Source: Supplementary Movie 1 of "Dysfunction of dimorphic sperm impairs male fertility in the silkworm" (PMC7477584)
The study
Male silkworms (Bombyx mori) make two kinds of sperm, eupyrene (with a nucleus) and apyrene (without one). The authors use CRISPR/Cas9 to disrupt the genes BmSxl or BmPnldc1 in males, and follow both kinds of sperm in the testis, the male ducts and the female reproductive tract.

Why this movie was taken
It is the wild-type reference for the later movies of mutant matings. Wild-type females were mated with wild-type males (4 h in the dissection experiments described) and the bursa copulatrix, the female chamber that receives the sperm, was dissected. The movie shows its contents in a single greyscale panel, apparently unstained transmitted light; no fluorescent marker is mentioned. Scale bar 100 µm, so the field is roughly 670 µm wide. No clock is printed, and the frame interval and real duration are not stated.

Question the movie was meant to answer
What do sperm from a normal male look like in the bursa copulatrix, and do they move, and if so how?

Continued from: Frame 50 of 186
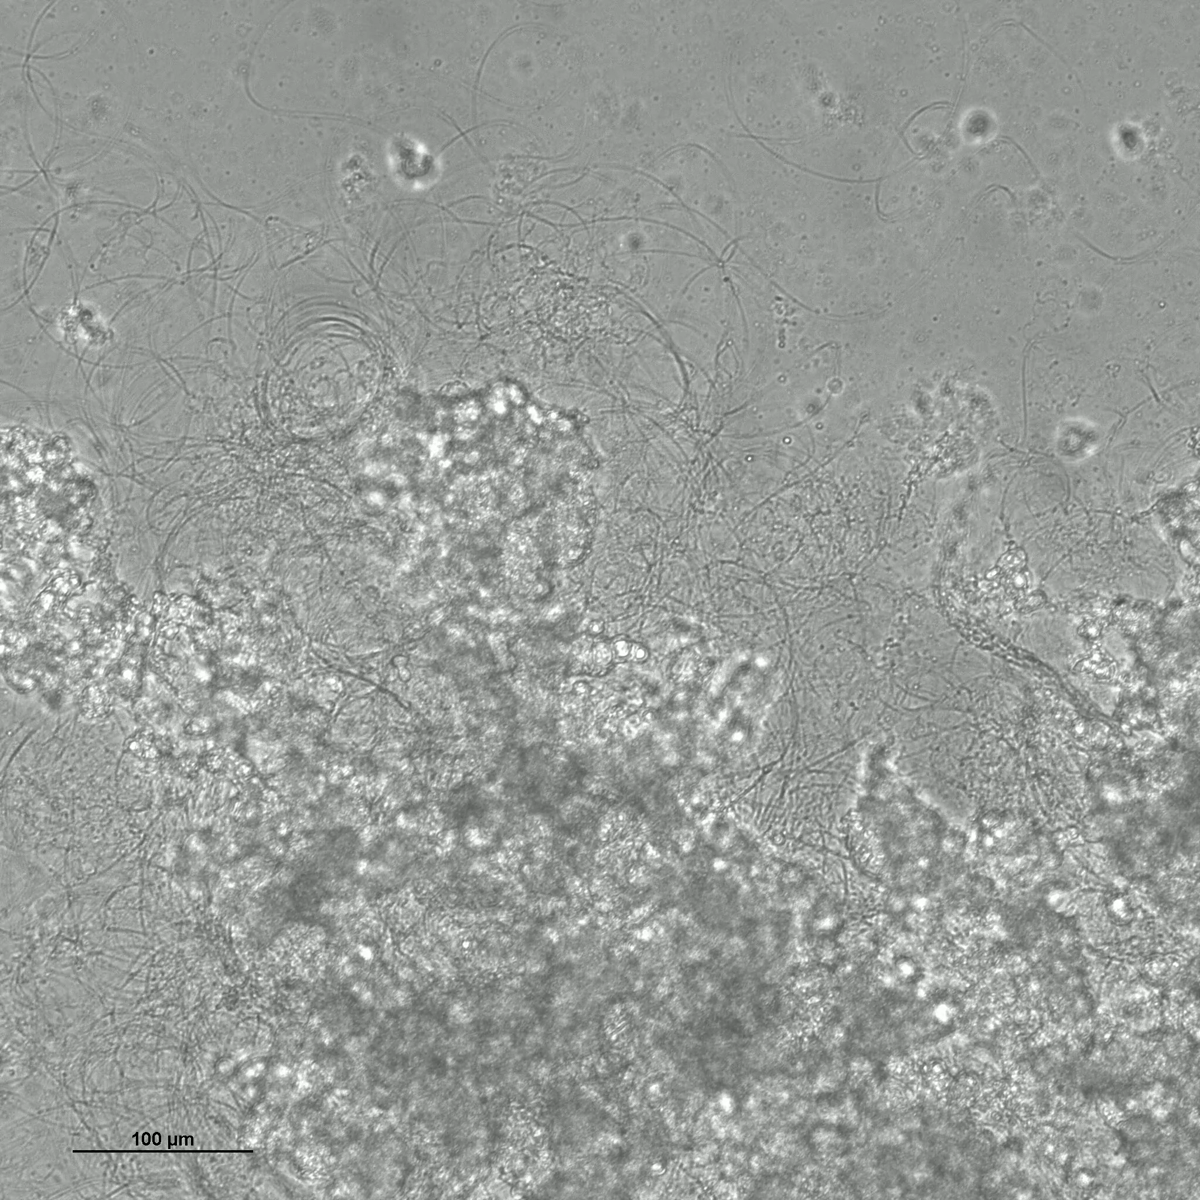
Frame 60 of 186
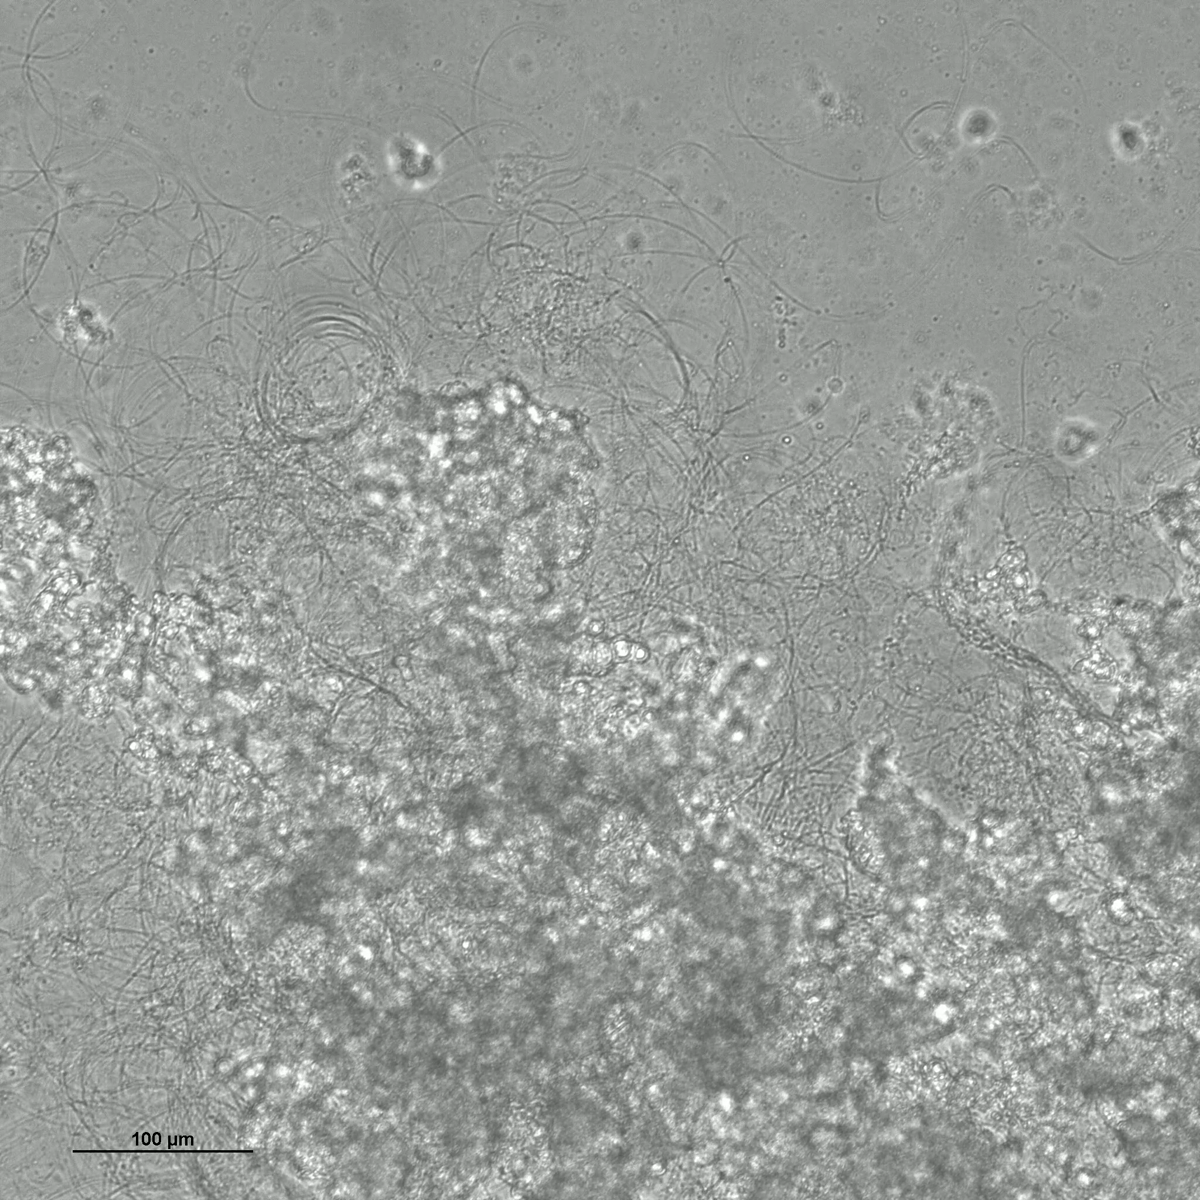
The sperm in the pocket keep bending locally, and the line beside the granular material below the cord again proves temporary. Filaments there are most aligned early in the interval, as clearly as in the first gathering, then loosen into a more open mesh. Sperm changing depth could contribute. Alignment comes and goes by similar amounts in meshes with no granular edge, so the edge and cord need not be steering these flagella. The timing is too uneven to call it a rhythm.

Filaments also change their crossings in the mesh between the central clump and the cord. The thicker filaments of the fan at the pocket's lower end keep their layout, so sperm there may be anchored in the secretion or simply immotile. The single thin sperm beside the globule opens from an angular loop into a wider one, bending with no crowd to push it. The cord, coil and smooth arcs in open fluid still hold their shapes, and no sperm can be seen travelling away.

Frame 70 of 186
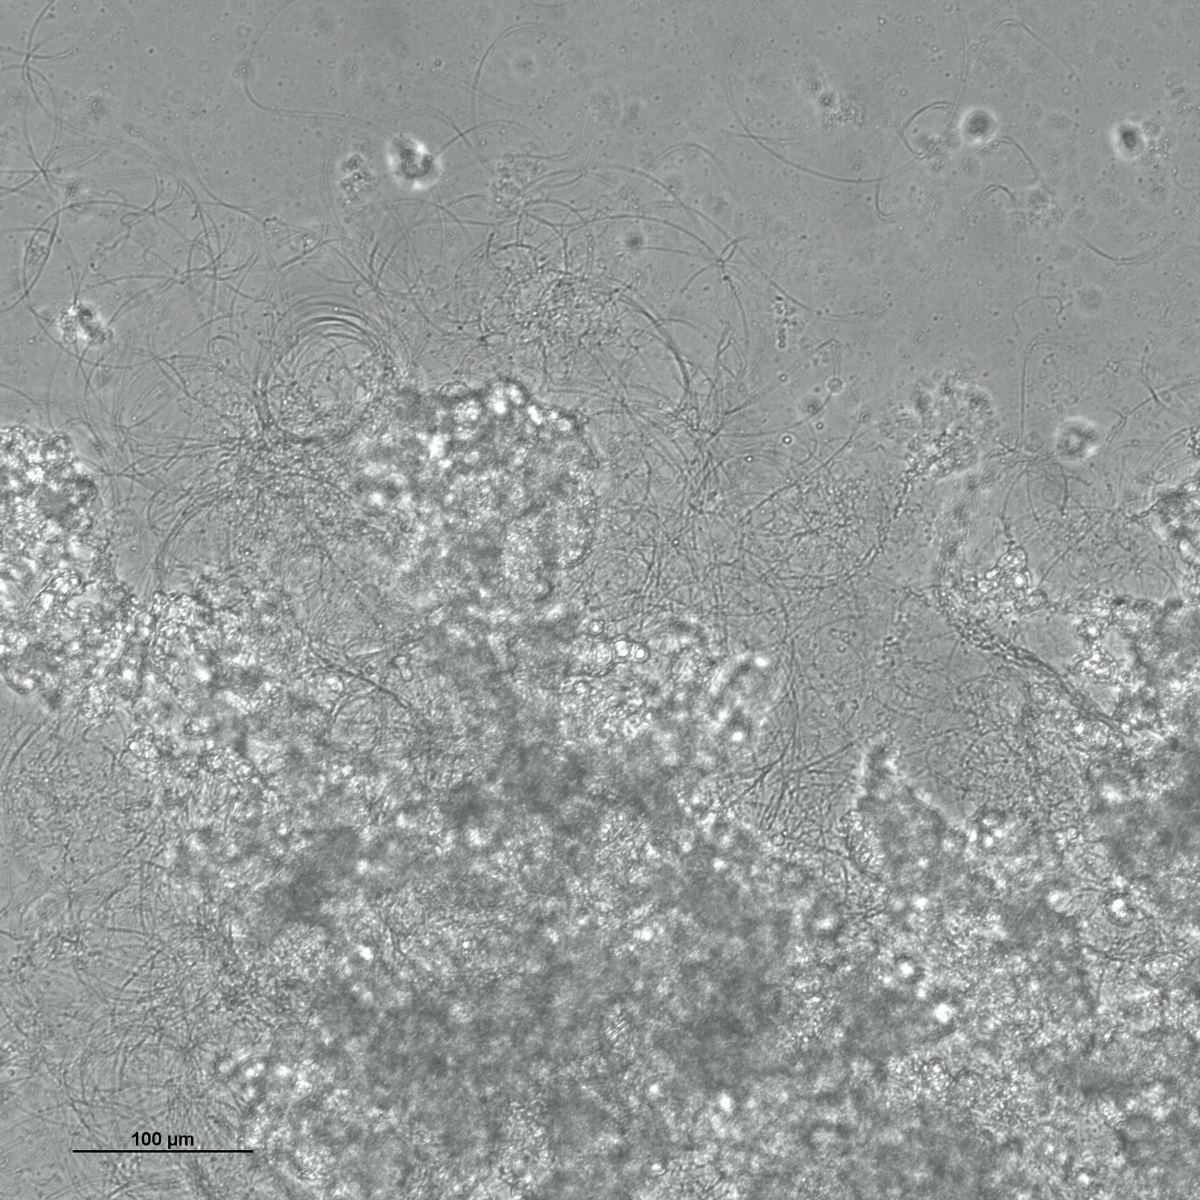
The motile sperm keep bending in place, without any new gathering. Across the pocket beside the cord and in the mesh by the central clump, thin filaments exchange curves and crossings while staying a loose network. The fan at the pocket's lower end keeps its thicker filaments, and a short, dark line of filament below it, along the granular edge, persists and only shifts slightly. These are probably sperm held in the secretion or not beating, with the fine mesh moving around them.

Sperm also rearrange in the mesh on the far side of the clumps, where the turnover is as fast as anywhere in the sample, so the activity is not confined to the pocket. The single thin sperm by the globule rounds out into an arch. The cord, coil and smooth arcs in open fluid still hold their shapes. The pattern remains sustained local stirring, without visible net travel or a clear group rhythm.

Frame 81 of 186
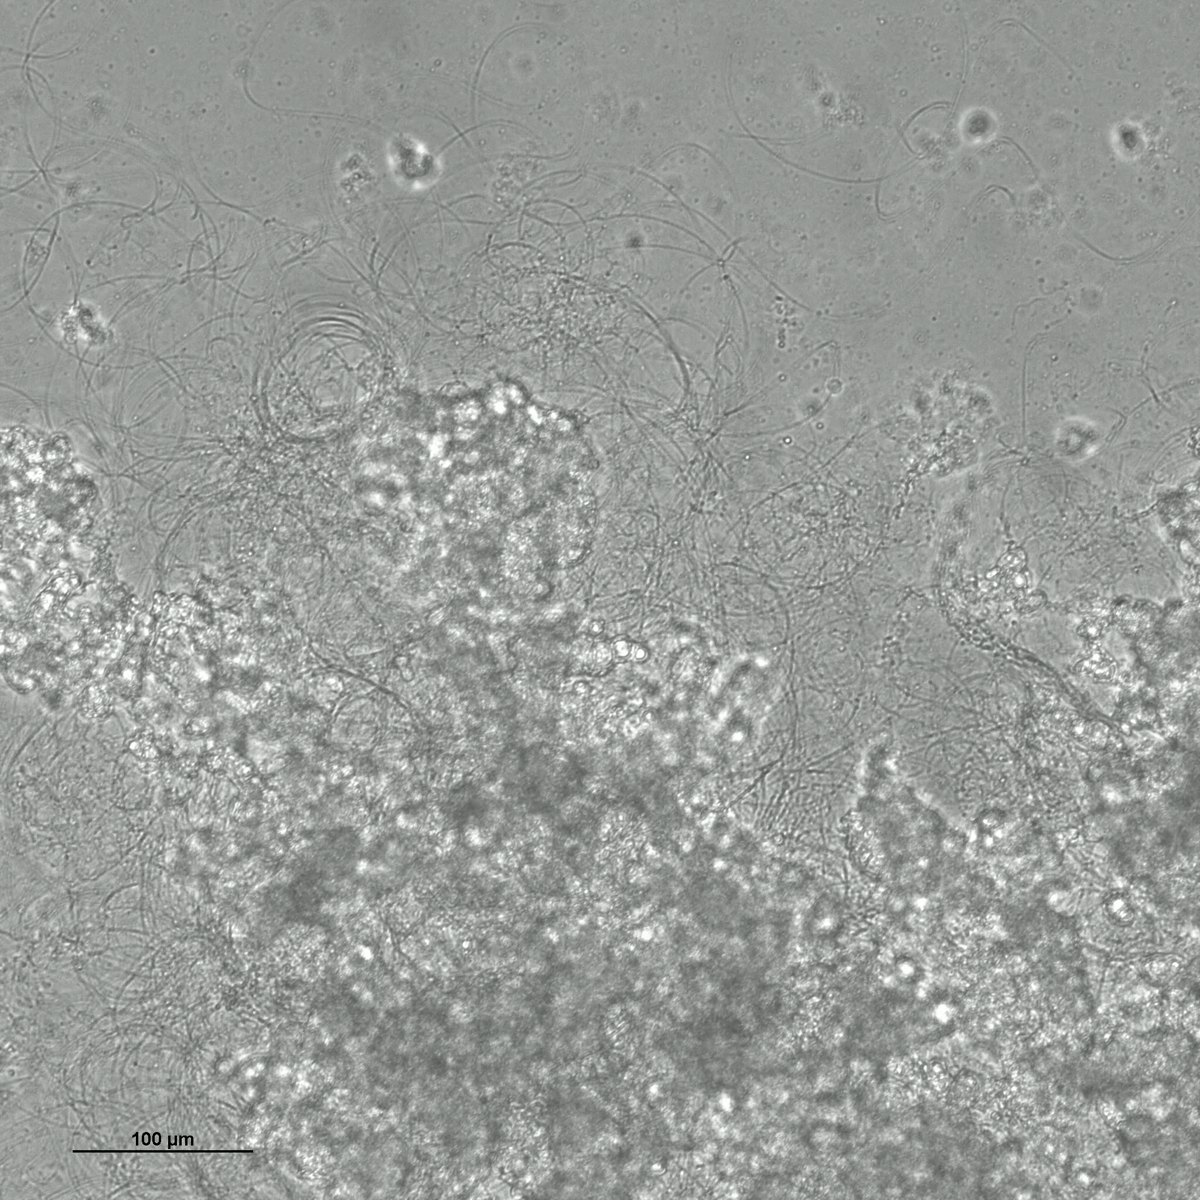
The motile sperm keep bending in place, and none of the looser groups tightens into a line. In the pocket beside the cord and the mesh above it, thin filaments keep trading curves and crossings, some as rounded loops. The fan at the pocket's lower end stays rooted in the same area: its thicker filaments keep their positions and only small shifts occur among the fine ones between them.

Beyond the cord, toward the open fluid, thin filaments near the small granular clumps and beside the loose globule change their curves, as they have since the start. One goes from a rounded arch to a more angular one. Smooth arcs lying close by, in the same fluid and equally free of neighbours, hold their positions. Crowding therefore explains neither the movement nor the stillness. The difference most likely lies in the sperm: thin ones, probably apyrene, are active, and thick ones, probably eupyrene, are inactive, slow or stuck to the glass. The coil's nested arcs keep their form, with thin filaments and granules moving inside the ring. No net travel is visible.

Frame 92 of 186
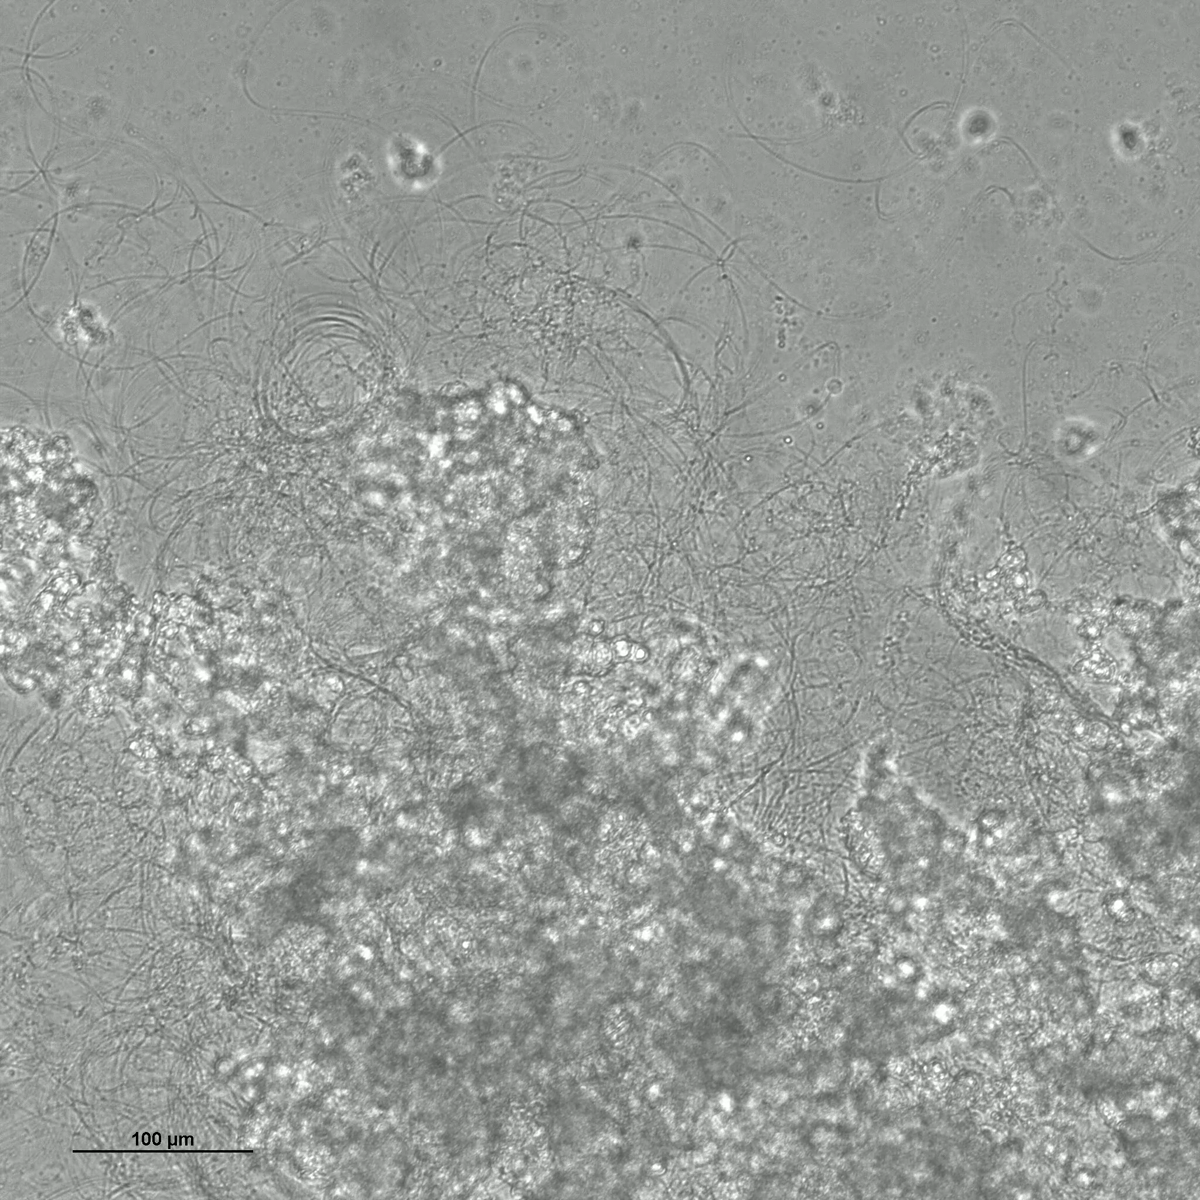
The motile sperm keep beating in place, and the sperm beside the granular material below the cord become somewhat more aligned after a loose phase. Filaments there draw into a darker, uneven cluster while the rest of the pocket stays a loose mesh. The change is modest and within what the other meshes of thin sperm show, so it probably reflects flagella meeting by chance; a change in depth could contribute.

The fan's thicker filaments keep their common base, as expected if the secretion holds them or they are not beating. At the border of the open fluid above the cord, the single thin filament goes from an angular bend to a broad, wavier arch. With few neighbours to push it, active bending is the likeliest cause, as in its earlier changes. The cord, coil and smooth arcs farther out remain nearly still, and no sperm visibly travels away.

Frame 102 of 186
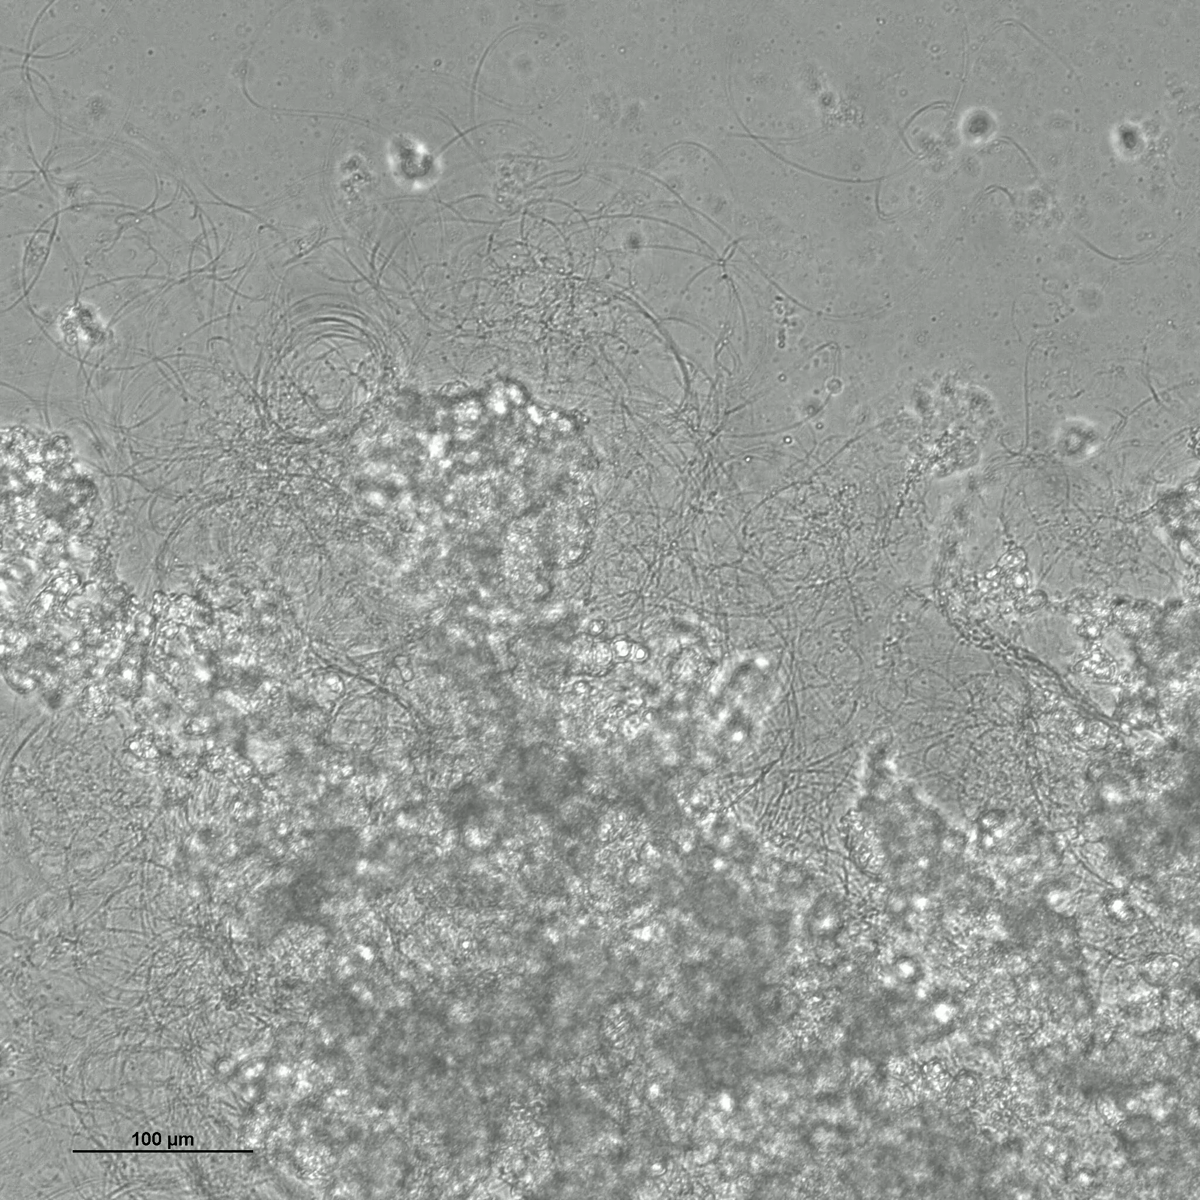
The motile sperm keep bending in place, and the sperm beside the granular material below the cord stay lined up rather than separating. Their alignment climbs a little further during the interval and a thin, uneven line is visible along the granular edge at the end, although individual filaments keep changing around it. It may include sperm snagged on the edge as well as passing neighbours.

Along the flank of the central clump, filaments keep the same direction and degree of alignment, and the fan below keeps its base. At the border of the open fluid, the broad wavy arch of thin filament changes again: a plain curved stretch now lies apart from a hooked one, so part of the sperm may have dipped out of focus or two thin sperm lie there. The cord, coil and smooth arcs farther out remain nearly still, and no sperm visibly travels away.

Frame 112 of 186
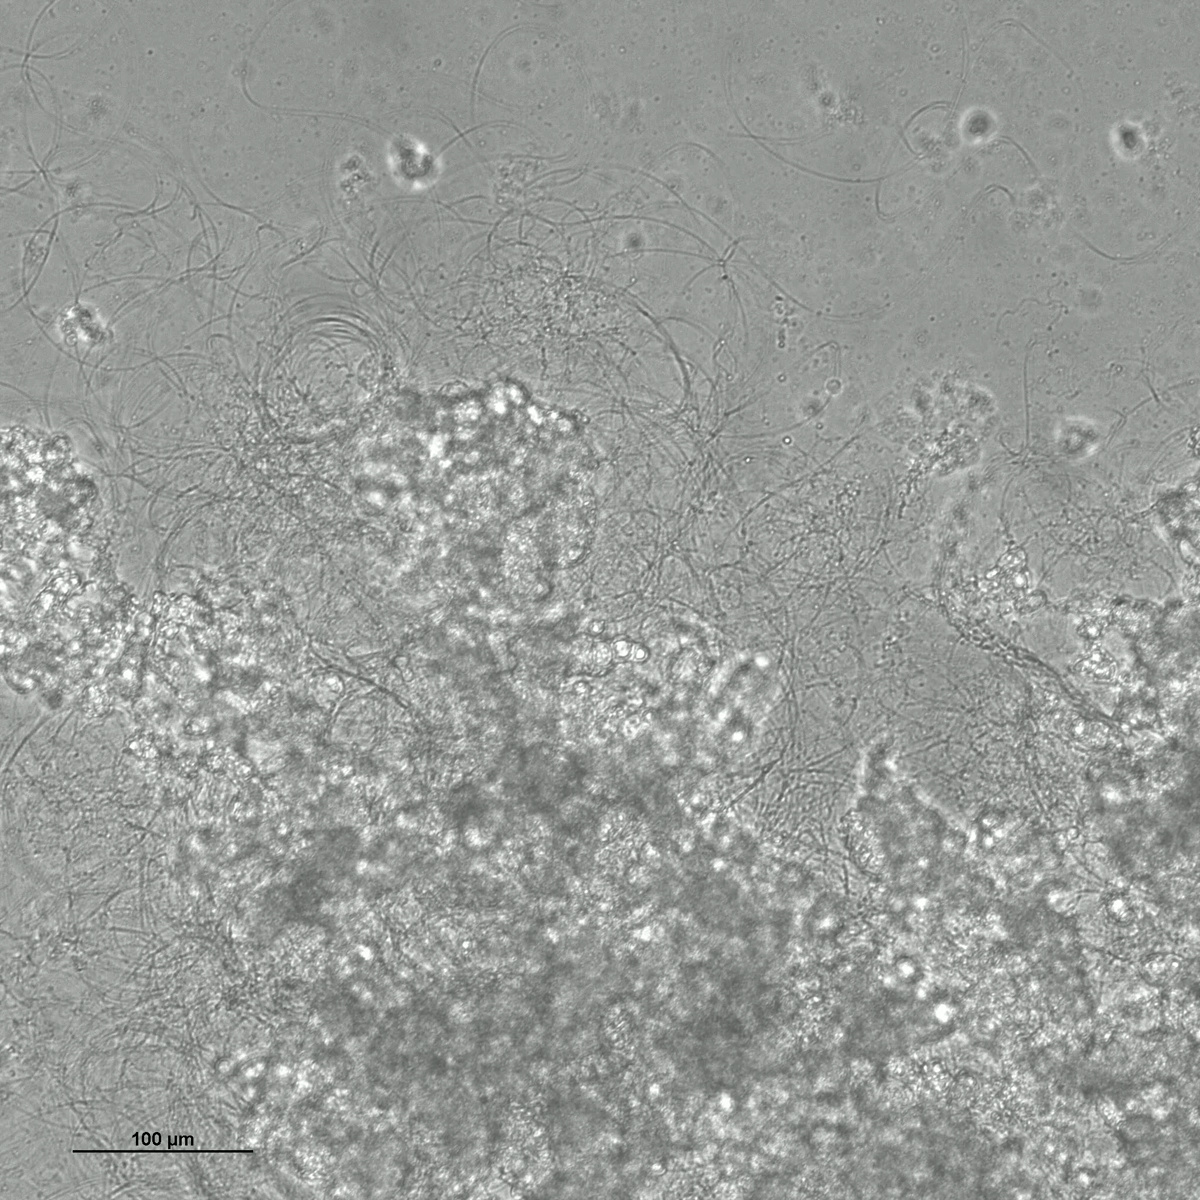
The motile sperm keep bending in place, and the sperm beside the granular material below the cord remain lined up. A thin line of filament is visible along the granular edge during the interval, with a mesh that keeps changing around it. Some flagella may be snagged there, leaving their free lengths to bend and be pushed, though stable filaments lying along the edge would look the same.

In the mesh above the cord, filaments keep trading crossings. At the border of the open fluid beyond it, the single thin sperm takes up a longer, shallow wave. With few neighbours to push it, active flagellar bending is the likelier cause. The fan keeps its base. The cord, coil and smooth arcs farther out remain nearly still. Stirring thus continues without visible net travel.

